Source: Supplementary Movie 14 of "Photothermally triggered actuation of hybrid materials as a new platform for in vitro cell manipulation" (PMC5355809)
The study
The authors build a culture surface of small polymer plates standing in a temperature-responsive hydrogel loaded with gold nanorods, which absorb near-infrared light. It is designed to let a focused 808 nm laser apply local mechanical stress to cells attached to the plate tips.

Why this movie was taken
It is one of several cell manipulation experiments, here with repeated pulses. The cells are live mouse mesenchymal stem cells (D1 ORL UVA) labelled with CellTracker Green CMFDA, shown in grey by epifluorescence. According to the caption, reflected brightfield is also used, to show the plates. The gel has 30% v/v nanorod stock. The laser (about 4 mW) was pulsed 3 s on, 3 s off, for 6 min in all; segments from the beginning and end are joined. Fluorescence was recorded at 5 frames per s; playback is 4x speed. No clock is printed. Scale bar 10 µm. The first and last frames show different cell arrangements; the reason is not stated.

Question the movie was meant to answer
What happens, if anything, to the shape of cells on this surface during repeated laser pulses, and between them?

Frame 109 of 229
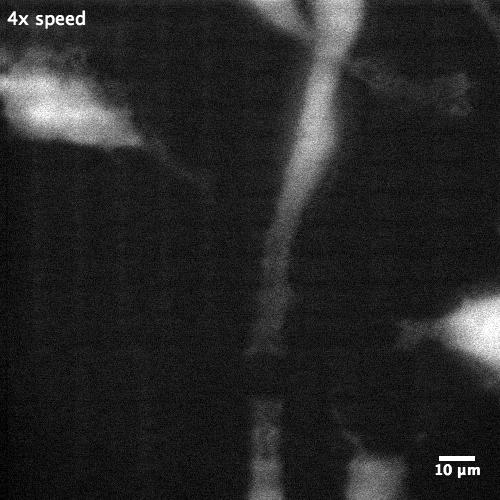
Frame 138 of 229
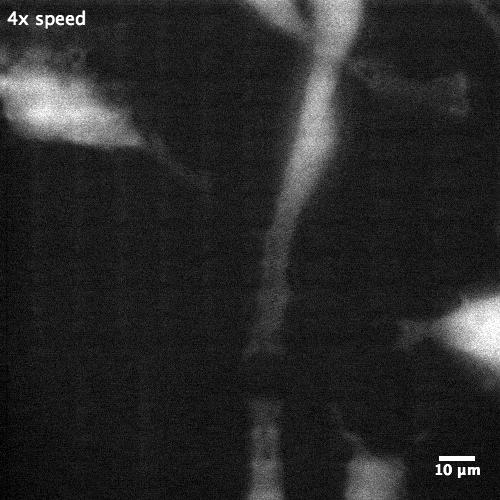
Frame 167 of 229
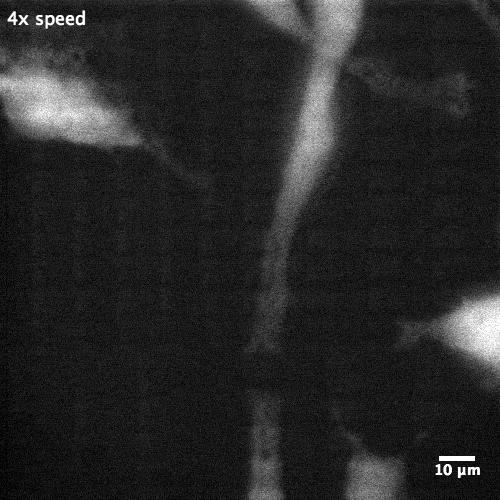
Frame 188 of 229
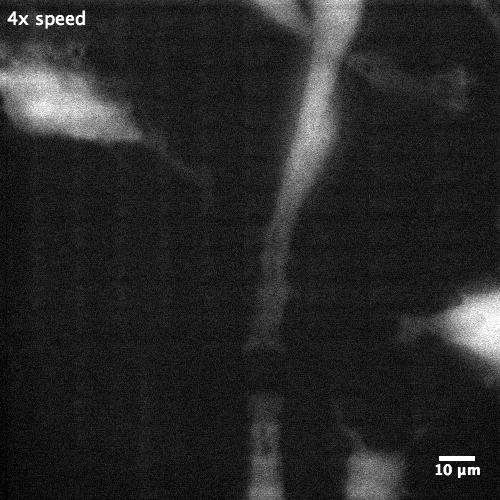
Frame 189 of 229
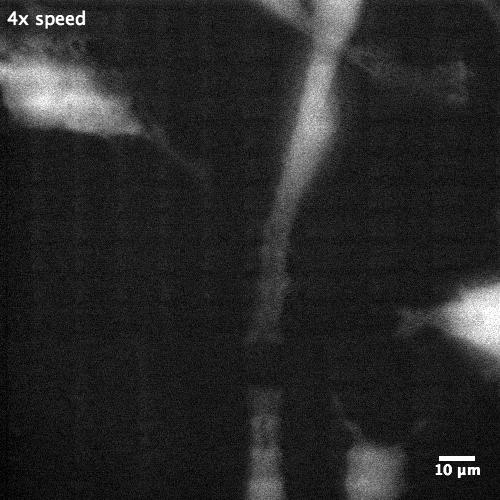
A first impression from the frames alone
One cell end is stretched and released four times while its own body and its neighbours stay put. Seen (from my notes): with each glow the end moves 2.4, 2.0, 2.2 and 2.8 µm toward the tail, mostly within about a second. The cell about 15 µm further back hardly moves, so about 15% strain is confined to roughly two plate intervals. Known: crawling or actin protrusion needs minutes for such distances. Inference: the end is carried by plates on shrinking gel, and strain dies out over one or two plate rows because each plate pins the cell. This makes the surface a way to strain part of one adherent cell. The unexplained part is how sharply the strain stops inside the cell.

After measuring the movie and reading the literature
Laser pulses pull one cell end, authors' design
In all four laser pulses measured on one cell, the tip nearest the warmed spot was pulled about two micrometres while the rest of that cell barely moved, which is what the authors built the surface to do and describe for another cell.

The test that would settle the mechanism, plate-tip positions under this cell, cannot be run: the movie contains no plate frames. Sharp confinement also failed to repeat clearly in the two other movies measured.

What is seen: in one spindle cell, at four of four glow pulses, the end facing the glow slides toward it by 1.7-2.7 µm, or 1.7-2.0 µm after subtracting the glow, against 0.1 µm of jitter. Six of six sham windows show no shift toward the glow, only slow return the other way. An edge 7 µm further back moves 0.3-0.7 µm, and one 16 µm back about 0.3 µm. The apparent stretch is 20-30% in the outermost interval (16-23% glow-subtracted), or 9-15% over 16 µm, so the first reader's figures hold roughly. Measured neighbour bodies move no more than 0.1 µm.

What speaks against a clean reading: spots inside the cell tracked by template moved away from the glow by about 0.4 µm in three of four pulses, and bands blur during pulses, so the interior profile is uncertain. The upper cell's tail lies in the spot and gives conflicting results.

In Movie 11 the end moved 1.6 µm, yet a band 15 µm back still moved 1.1 µm; only 32 µm back was it still, and the neighbour did not move. In Movie 13 the end moved 0.6-0.9 µm in three of four pulses, with conflicting readings further back and faded bands in the adjacent cell. In Movie 10, mostly at higher power, the adjacent cell looks deformed too. So the pull repeats, but its reach varies between experiments.

The explanation is the authors' own. Fig. 1 draws it. Supplementary Note 12 says, for Movie 11, that three plate rows moved, the edge shifted about 3 µm with about 17% local strain, nothing moved by the fourth row, and neighbours were unaffected (Supplementary Fig. 22). Fig. 5 plots plate displacement against distance and the incomplete return between pulses. Supplementary Figs 23e-f and 24 show this movie's cells recovered and alive. The 'unexplained' end of the strain is thus accounted for by unmoved plates, as an inference for this cell. Later nanorod microgels also load chosen parts of single stem cells. What remains new is four per-pulse numbers for one more cell.

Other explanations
Glow altering the apparent edge: explains up to 0.8 µm; shift survives subtraction and outlasts the glow; as full account ~2%. Stage movement: distant bodies still within 0.1 µm; ~1%. Local focus change as plate tips dip (authors mention downward motion): bands blur here and in Movie 13; likely contributes to interior readings, ~4% as main cause of the end shift. Active contraction or protrusion: step-like onset with the glow and slow return fit gel swelling; ~1%. Cell mechanics rather than plate profile setting where strain stops: cannot be tested without plate frames; ~5%.

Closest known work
PMC5355809 (opened; source): same surface, cell line and power; the same localised end stretch reported for Movie 11. Left as new: per-pulse numbers for one more cell. PMC12783973 (opened in passages): nanorod microgels apply local force to chosen regions of single stem cells; same principle, but 3D microgel and not plate tips. PMC10990938, PMC8458571: search listing only, not opened.

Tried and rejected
First edge tracking locked on the band at y 425 and missed the true end at y 400; redone after the kymograph. Upper-foot template jumped by up to 7 µm; discarded. Movie 13 row-2 edge (-4.6 to -5.5 µm) jumps between blurred bands and is not a displacement. Whole-frame registration of Movie 10 failed across stage moves, so it stayed visual. Pulses in the first half of the main movie were not tested because the stage moves. Cannot be run: plate tips with and without this cell. Literature searches gave nothing closer than the source.

